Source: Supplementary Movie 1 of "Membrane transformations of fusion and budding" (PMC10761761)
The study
The authors review super-resolution (STED) imaging of exocytosis and endocytosis in live bovine adrenal chromaffin cells in primary culture, and what it shows about how membranes change shape during fusion and budding.

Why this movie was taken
It illustrates how two probes are used together to follow single events at the plasma membrane. The cell was stimulated with a 1-s depolarization. Green is PHG, a fluorescent PH domain that binds PtdIns(4,5)P2 and labels the cytosol-facing leaflet of the plasma membrane; it can diffuse into structures connected to that leaflet. Red is Atto 532 (A532), a cell-impermeable dye in the bath, used to show whether a space is open to the extracellular solution. Each frame is a vertical (XZ) STED section at the cell-bottom membrane; a thin layer of bath and the coverslip (not visible) lie below. The channels appear to be shown separately, green above and red below. Frame interval and scale for this movie are not known.

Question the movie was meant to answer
After depolarization, does the membrane label change in shape or distribution, and does the bath dye distribution change with it?

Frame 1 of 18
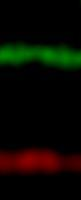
The bottom membrane of a chromaffin cell, the adrenal cell that stores catecholamines in dense-core vesicles, is seen here edge-on, with cytosol above it and a thin film of bath between it and the coverslip. In these cells, depolarization opens voltage-gated calcium channels, and the calcium that enters drives SNARE-mediated vesicle fusion. Other work shows that a fused vesicle can remain as an Ω-shaped pocket, close its pore or flatten into the surface, and that endocytosis can bend flat membrane inward through Λ to Ω and then O shapes. PHG, bound to PtdIns(4,5)P2, outlines any membrane continuous with the cytosolic leaflet, while A532 enters only spaces open to the bath, so together they can show whether a pocket forms and whether it is open.

At present the membrane is a continuous, nearly flat sheet: PHG forms an unbroken band with no Ω profile or detached ring on its cytosolic side. Its underside arches up slightly near the middle, and A532 is thicker and brighter beneath that arch, so bath probably fills a shallow recess there. This could be a slight initial dimple or simply uneven adhesion to the coverslip. The frame does not show whether the depolarization has already been given.

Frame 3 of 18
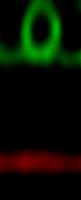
The membrane now carries a large PHG-lined profile reaching into the cytosol, most likely a dense-core vesicle that has just fused or hemifused. PHG forms a ring around a dark lumen and meets the surface at its base, one frame after the membrane was still flat; the outer wall runs out of view at its top, so its full size is not shown. PtdIns(4,5)P2 and bound PHG can spread quickly from the plasma membrane into the vesicle's cytosolic leaflet once the two are joined. Inward budding is less likely, because no Λ stage is seen and a bud would enclose bath dye. A PHG-labelled vesicle moving into the section remains possible.

A532 is absent from the lumen. A pore too small to resolve would not by itself explain this: in these cells, open profiles with pores below about 60 nm still contain A532 (PMC9237132). Either no pore has opened, as in hemifusion, where only the cytosolic leaflets merge, or the pore is narrower than the dye or has already shut.

PHG along the flanking membrane falls to about 60% of its starting level. The ring holds far more PHG than the visible flanks lose, so redistribution from them cannot be the whole explanation. In these cells a 1-s depolarization lowers PtdIns(4,5)P2 within milliseconds, as calcium activates synaptojanin (PMC12526769), which may contribute, although calcium is not reported here. The shallow arch is now occupied by the profile's base. A532 below flattens a little but stays thickest there, so that dimple did not visibly deepen into this structure.

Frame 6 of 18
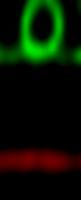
The profile is still gaining PHG and widening slightly, so its cytosol-facing leaflet is probably joined to the plasma membrane, letting PtdIns(4,5)P2 spread into it. The ring becomes about a tenth wider from wall to wall than when it first appeared, and PHG rises most at the base beside the surface, as expected if lipid enters there. Two membranes lying close together at the base could also look bright, and PtdIns(4,5)P2 made on the vesicle itself would recruit PHG from the cytosol, so the brightness alone does not prove lipid entry.

A532 still does not enter the lumen, although it is plentiful in the bath just below, where its brief upward bulges subside. This absence is informative: in the companion movie of hemi-to-full fusion, A532 entering a similar profile becomes several times brighter than the bath film within a few frames. PHG-lined profiles without dye after stimulation have been interpreted in these cells as hemifused (PMC9444071), and that reading fits here. A pore too narrow for the dye itself, or one that shut before dye could be detected, remains possible.

PHG in the plasma membrane beside the base thins on one side to about a third of its starting level, close to a gap. The opposite side stays joined to the profile, and there is no sign of collapse into the surface or detachment.

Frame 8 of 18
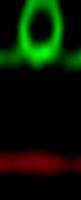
The profile is still taking up PHG while remaining attached to the plasma membrane and closed to bath dye. Since frame 6 its wall has brightened by roughly a tenth and its base by about a quarter, reaching the top of the display range. A532 stays out of the lumen and forms only a low central rise in the bath film, no larger than its earlier fluctuations. The growing mismatch between the two labels fits hemifusion; a pore too narrow for dye, or one that reclosed, is still possible.

The base is informative: PHG runs across it as the brightest part of the profile. A wide hemifusion diaphragm would lack the cytosolic leaflet and should leave a PHG-poor gap, so any diaphragm or pore is probably too small to resolve. The brightness is not specific to hemifusion, however: in the companion kiss-and-run movie, the base also becomes bright after a visible pore has closed.

The base now bulges slightly toward the bath, perhaps a small local deformation. The ring has widened a little more, and PHG in the flanking membrane begins to recover, though it remains thin close to one side of the base. There is no sustained flattening or separation.

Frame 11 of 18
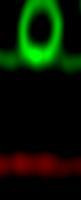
The profile is now in a steady attached state, neither opening detectably to the bath, flattening into the surface nor pinching away. PHG continues to line a wall whose visible width has levelled off, and A532 remains outside the lumen, breaking only into patches within the bath film. Hemifusion still fits best. If so, it has outlasted its first few frames without opening a dye-permeable pore, although the time this represents is unknown. A pore too narrow for dye, or a reclosed one, remains possible.

PHG stays about twice as bright in the wall as in the flanking plasma membrane. Diffusion alone should only even out PtdIns(4,5)P2 between connected leaflets, so the excess may reflect local retention or synthesis, or continuing loss of the lipid from the plasma membrane, though steep walls can also look brighter in a vertical section. The brightest spot at the base shifts slightly from side to side and so does not mark a fixed pore site. The small bulge toward the bath has rounded off, so it was not a lasting deformation.

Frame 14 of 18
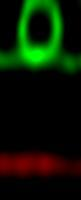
The profile remains attached and closed to bath dye, while PHG in the flanking plasma membrane recovers to roughly 80–90% of its starting level. The ring does not lose PHG as the flanks regain it, so the early dimming was not simply a lasting transfer of label from the flanks into the profile. A passing fall in plasma-membrane PtdIns(4,5)P2 is one possible explanation, but the movie does not report its cause. The recovered membrane is patchy on one side, and the bright base redistributes again as it has before.

PHG still lines a wall of about the same size, but its persistence does not show whether the leaflets are still joined. In these cells PHG can also be sustained, or fade only after a delay, once a pore has closed (PMC9237132). The absence of A532 is the stronger evidence. In similar recordings, dye trapped behind a closed pore bleaches gradually, with a time constant of 1.5–3.5 s (PMC9237132), and no such fading of dye in the lumen was seen. Hemifusion remains my preferred reading, although the unknown frame interval leaves room for an unseen opening and closure.

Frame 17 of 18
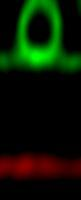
The profile remains attached to the plasma membrane with no dye detected in its lumen. PHG in its side walls dims by about a fifth over these frames, while the base stays brightest and the size hardly changes, so this is not collapse or detachment; a small shift of the section or a modest loss of PtdIns(4,5)P2 could explain it. PHG in the flanking membrane is patchy but runs up to the base on both sides, without the near gap seen earlier, so the cytosolic leaflet could be continuous there.

A532 in the bath is at least as bright as before, so loss of dye outside does not explain the dark lumen. An open, dye-permeable pore should let fresh dye replace any that bleached, which argues against such a pore now. It does not rule out an earlier pore that closed, or one too narrow for the dye. Hemifusion still fits best; if it is correct, the vesicle's catecholamines would remain inside despite the merged leaflets, although release was not measured here.

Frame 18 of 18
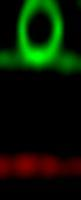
The profile ends the movie still attached to the plasma membrane and with no bath dye detected inside. PHG in the side walls returns to its earlier plateau while the base stays brightest, so the preceding dip was a passing fluctuation and this rise need not mean new lipid entry. A532 gathers into two patches in the bath film without extending into the lumen.

Across the movie, then, a lasting PHG-lined ring joined a nearly flat membrane, with no matching redistribution of A532. That is what hemifusion predicts: the cytosolic leaflets merge, lipid is shared and the contents stay sealed off. It remains an inference, because a pore narrower than the dye, one that opened and closed unseen, or an already closed PHG-labelled vesicle entering the section could give a similar picture. Budding is a weaker alternative, since a bud should enclose bath dye that would take time to bleach. The sections show neither the leaflets themselves nor catecholamine release.

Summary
In chromaffin cells, depolarization lets calcium in, which drives dense-core vesicles to fuse with the plasma membrane. PHG reports PtdIns(4,5)P2 on the cytosolic leaflet, and A532 reports spaces open to the bath. The frame interval and scale are unknown, so times are frame numbers and sizes are relative.

The plasma membrane starts nearly flat, with a shallow central arch over bath (frame 1). By frame 3, a PHG-lined ring stands on its cytosolic side, with no Λ-shaped intermediate seen; its top lies partly out of view. The ring gains PHG until about frame 8 and widens by about 15%, then stays attached at nearly constant size to frame 18. PHG in the flanking membrane falls to about 60% of its starting level as the ring appears, then recovers to roughly 80–90% by frames 13–14. The ring never collapses, visibly detaches or fills with A532.

My preferred reading is hemifusion: the cytosolic leaflets merge and share lipid, while the vesicle contents stay sealed from the bath. PHG-lined profiles without dye have been interpreted this way in these cells (PMC9444071). It remains an inference here, because the leaflets, calcium and catecholamine release were not observed.

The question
PHG changes clearly in shape and distribution, from a flat band (frames 1–2) to a ring by frame 3 that lasts through frame 18. A532 shows no matching change: its bath film fluctuates, but no dye is detected in the lumen in any frame from 3 to 18. In the companion hemi-to-full-fusion movie, dye entering a similar profile becomes several times brighter than the bath film, so an open lumen should have been obvious.

The movie therefore answers the descriptive question clearly, but the mechanism only partly. A pore too small to resolve is not enough to explain the dark lumen, since such pores still pass A532 (PMC9237132); it would have to be narrower than the dye. A pore that opened and closed between frames, or a closed PHG-labelled vesicle entering the section, could look similar. Budding is less likely, because it should enclose bath dye, which bleaches over seconds (PMC9237132). The moment of depolarization is not marked, so the frames alone do not tie the event to the stimulus.

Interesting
1. PHG in the flanking membrane dips as the ring appears and later recovers, while the ring keeps its label. The ring gains more PHG than the visible flanks lose, so transfer from them is not enough. Depolarization lowers PtdIns(4,5)P2 in these cells through calcium-activated synaptojanin (PMC12526769), which could produce the dip and leave the wall about twice as bright as the flanks. My confidence is moderate for the dip and low for its cause, as geometry and image processing also affect brightness. A neutral membrane marker, calcium removal and synaptojanin knockdown would test it.

2. The base remains the brightest region, though its peak shifts slightly. Fusion proteins or curvature may concentrate PtdIns(4,5)P2, or two close membranes may overlap optically. A bright base also appears after pore closure in the companion kiss-and-run movie, so it is not specific to hemifusion. My confidence in a biological cause is low, and the base is at the top of the display range from about frame 8. Imaging SNAREs or dynamin with a neutral membrane dye could separate these.

3. The ring forms near the initial arch (frame 1), above a part of the bath film that stays richer in A532 throughout. Membrane curvature could favour the site, but uneven adhesion and coincidence are equally plausible. My confidence is low, as this is one event. Mapping pre-stimulus curvature against many event sites, with and without actin disruption, would test it.

